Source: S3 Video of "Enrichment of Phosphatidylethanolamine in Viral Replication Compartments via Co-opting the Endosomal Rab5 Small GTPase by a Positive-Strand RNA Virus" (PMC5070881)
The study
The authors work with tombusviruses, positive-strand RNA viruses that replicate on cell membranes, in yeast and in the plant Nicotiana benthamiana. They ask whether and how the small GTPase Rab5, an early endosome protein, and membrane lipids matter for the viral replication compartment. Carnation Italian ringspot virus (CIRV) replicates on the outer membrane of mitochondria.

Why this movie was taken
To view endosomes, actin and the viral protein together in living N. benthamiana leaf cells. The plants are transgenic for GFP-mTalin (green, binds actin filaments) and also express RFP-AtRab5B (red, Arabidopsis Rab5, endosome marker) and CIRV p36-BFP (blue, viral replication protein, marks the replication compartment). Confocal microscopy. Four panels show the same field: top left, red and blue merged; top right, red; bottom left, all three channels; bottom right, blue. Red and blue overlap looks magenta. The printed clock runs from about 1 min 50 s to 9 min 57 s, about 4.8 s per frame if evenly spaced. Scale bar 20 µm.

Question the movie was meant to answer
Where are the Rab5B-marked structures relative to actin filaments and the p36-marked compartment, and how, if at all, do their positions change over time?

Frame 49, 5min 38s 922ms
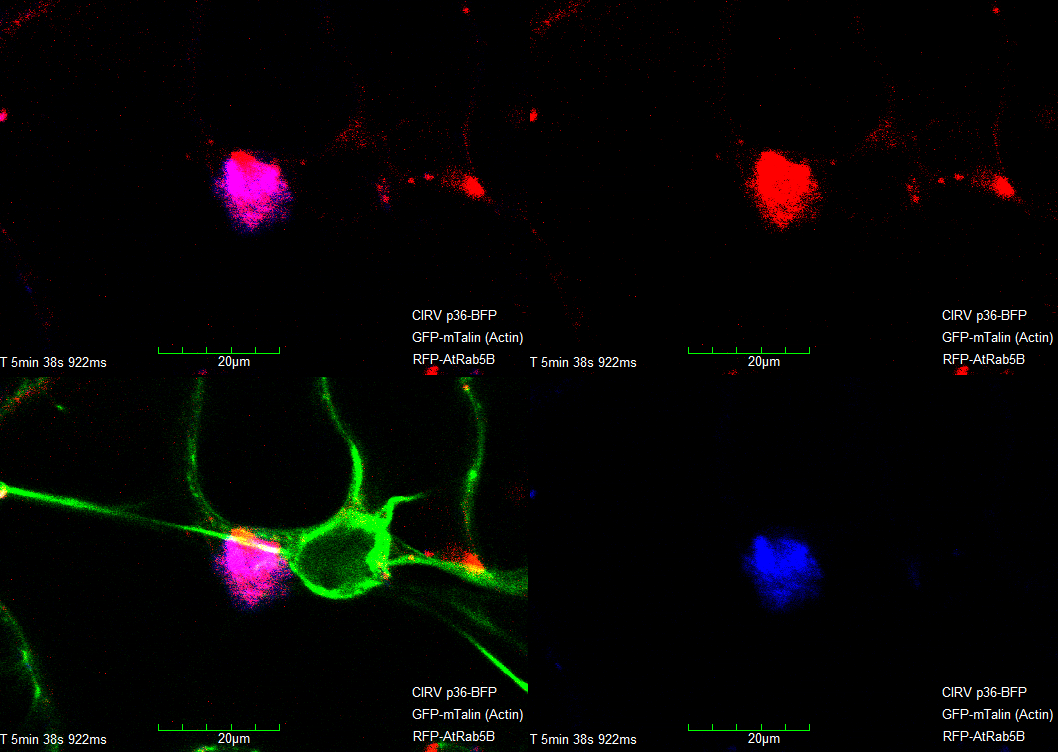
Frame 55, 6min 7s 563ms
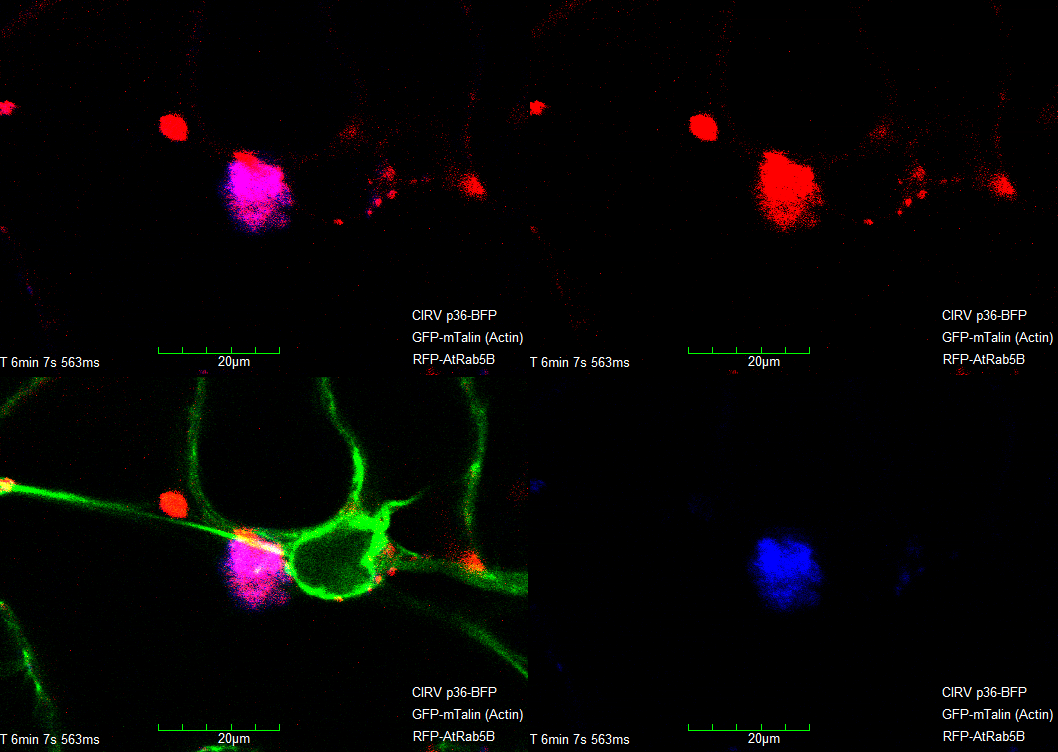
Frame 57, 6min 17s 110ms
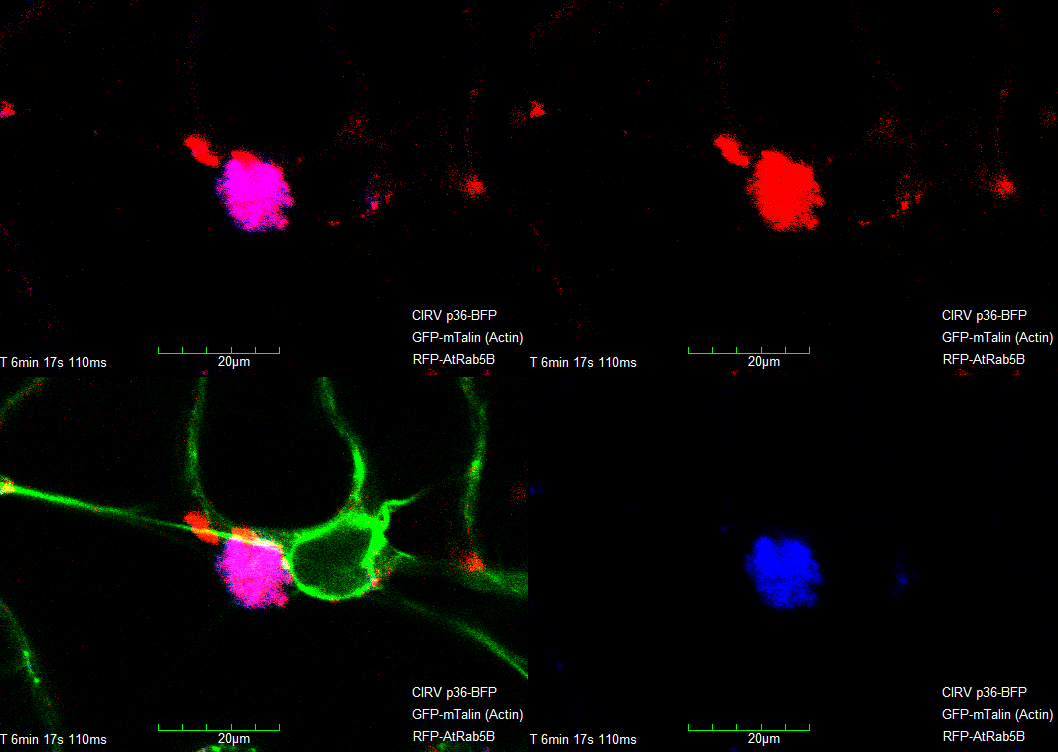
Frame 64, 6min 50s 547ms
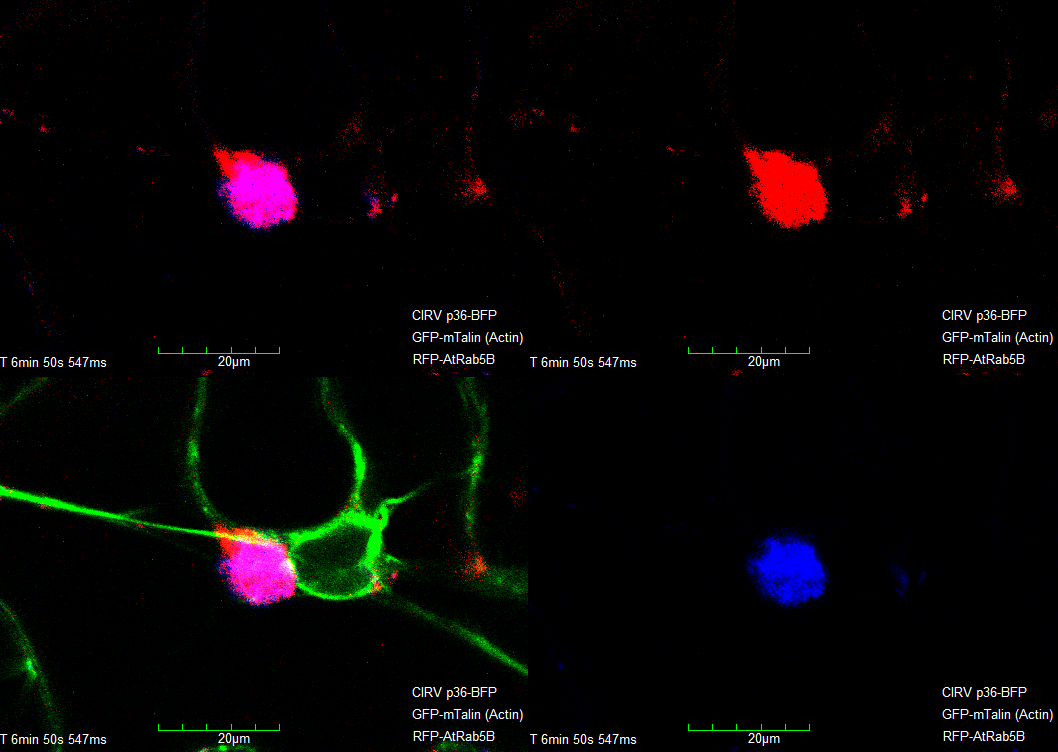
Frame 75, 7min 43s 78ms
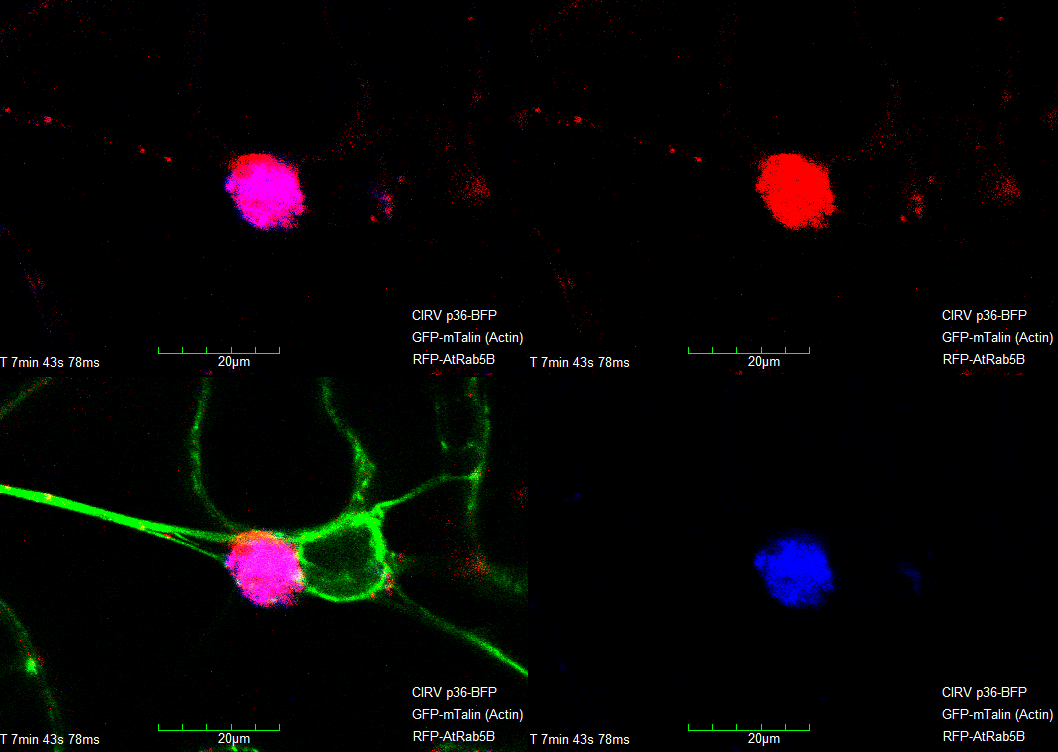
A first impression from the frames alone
A large, p36-poor Rab5B-channel body travels to the compartment, stretches at the actin junction, docks and then dwindles. Seen: a body about 4.5 µm across, far larger than the other puncta, advances in steps. It slows and elongates, with a slight waist, where two cables meet, then loses its separate outline against the Rab5B cap. A small p36 spot trails it. Over about the next minute the lobe flattens and the Rab5B area outside p36 falls, while the p36 area does not grow. Known: conventional plant Rab5s mark multivesicular endosomes, and myosins move organelles at similar speeds. Inference: an endosome aggregate may be delivered whole and then spread over the compartment, enter it or disperse. A deformable plastid with red autofluorescence that pauses and leaves focus is a serious alternative. If it is endosomal, bulk delivery of pre-clustered endosomes would differ from recruitment one vesicle at a time.

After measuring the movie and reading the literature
A large red body parks beside virus compartment
In one virus-infected plant cell, a single red body about 5 µm across, of unproven identity and possibly a plastid rather than a cluster of endosomes, travels to the viral compartment beside the nucleus, lies against it and is gradually lost as a separate shape; delivery of its contents is untested.

The tests that would identify this body could not be run: there is no far-red channel, plastid marker, RFP-free cell or z-stack. All that follows rests on one body in one cell.

A large red body does come to the viral compartment. It is faint at frame 52, sharp at frame 53, and by frame 58 has joined the red object. At 4-6 µm it is far larger than the ordinary Rab5B spots, whose median area is about 1 µm2, and it holds little p36.

Several details change on measurement. It first moves about 5 µm away, then 14 µm towards the compartment, then slows. It starts near a thin separate strand and meets the main cable at about frame 56. The waist is in one frame, where the bright cable crosses. A p36 spot rides at its rear in three frames, and another lies ahead at frame 53.

Its fate is open. The p36-poor red area falls from 1,054 pixels at frame 58 to 386 at frame 80. The same measure fell by half between frames 29 and 45 with no arrival, and p36 brightness rose 42% around the docking, so focal depth was probably changing. Yet this is not a complete answer: over frames 70-80 p36 brightness rose while p36-poor red kept falling, unlike the earlier fall. Exit from focus, flattening, bleaching and absorption all remain, and red saturation prevents following the material.

Its identity is also open. The body is smooth, lens-shaped, plastid-sized and weakly visible in green and blue, and chloroplasts in this cell type travel to the nucleus with actin involved. I lean to a plastid, at about 45%. Against that, its green at frame 54 equals that of a small mover in the TBSV movie, bright RFP could bleed through, and the comparison bodies are not clean. An endosome cluster is about 35%, with true bulk spreading about 15%; an RFP-rich bleb or aggregate about 20%.

No event of this size appears in what I viewed of the other two movies. One of the two, TBSV, shows smaller red bodies, one carrying a viral spot and parking, another reaching the compartment, as in the paper's Fig 6E. Fig 6G uses small puncta from this movie, not this body. Recruitment of Rab5B endosomes on actin is thus the authors' claim already; what remains new is a single undescribed body. Recording far-red emission, in cells with and without RFP, would test the plastid reading.

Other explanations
(1) Rab5B-positive endosome aggregate delivered whole, about 35%; within this, real bulk entry or spreading about 15%. FOR: RFP-Rab5B channel; Rab5B puncta use the same cable; smaller red bodies reach the S2 compartment (Fig 6E); f54 green matches a small mover. AGAINST: far above puncta in size; no granules visible, though saturation would hide them; no evidence that contents enter the p36 area.
(2) RFP-rich cytoplasmic bleb or protein aggregate carried by streaming, about 20%. FOR: bright, smooth. AGAINST: nothing specific either way.
(3) Splice, noise or a display artefact, under 1%: matching positions in separate panels over f53-57.
Dwindling: absorption, exit in z, flattening under the cable, or bleaching. FOR focus/z: the measure falls by half at f29-45 without an arrival, and a rounded p36-poor lobe seen at f20-31 flattens by f38-46. AGAINST focus/z alone: at f29-45 blue fell too (772k to 418k), but over f70-80 blue rose (678k to 783k) while p36-poor red still fell (615 to 386 px), so the pre-arrival fall is not a matched control for that later part. Bleaching or defocus also acts: the resident red body's mean falls from 169 (f1) to 106 (f85).

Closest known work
Nearest: PMC5070881 (source, opened), same movie: actin-guided Rab5B endosome recruitment; what is left is only the undescribed 5 µm body and its unknown fate, n=1.
PMC5815851 (opened, passages): in N. benthamiana epidermal cells chloroplasts move to and cluster at the nucleus with actin involved; same cell type and destination if the body is a plastid; differs in immune induction and plastid markers.
PMC4749184 (opened, passages): large TBSV p33 sites lie where GFP-mTalin cables intersect; same plant line and geometry; no Rab5 body delivery in what I read.
PMC6342326 (opened, passages): follow-up citing Rab5 endosome recruitment; no bulk delivery in what I read.
PMC5821325 (opened, passages): chloroplast sizes 3-10 µm; Arabidopsis, supports size only.
PMC3656112 (abstract in search only): potyvirus vesicles and actomyosin-dependent chloroplast aggregation; different virus.

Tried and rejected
Mass balance of red before and after docking: red saturated, blue rises at the same time.
Falling p36-poor area as proof of absorption: it also falls before any arrival. As proof of focus change: also fails, because blue rises over f70-80.
Plastid by channel ratio: indecisive. Compartment green is 20-79 where red is saturated, resident bodies lie on bright actin, f54 matches a small S2 mover, and my search for small red puncta off actin returned none, so it had no RFP-only reference and counts for nothing.
S1 as a no-plastid control: different construct, unknown gain, frames sampled.
Literature searches for bulk or clustered Rab5 endosome delivery in plants: no match in titles and openings; absence in a limited search only.

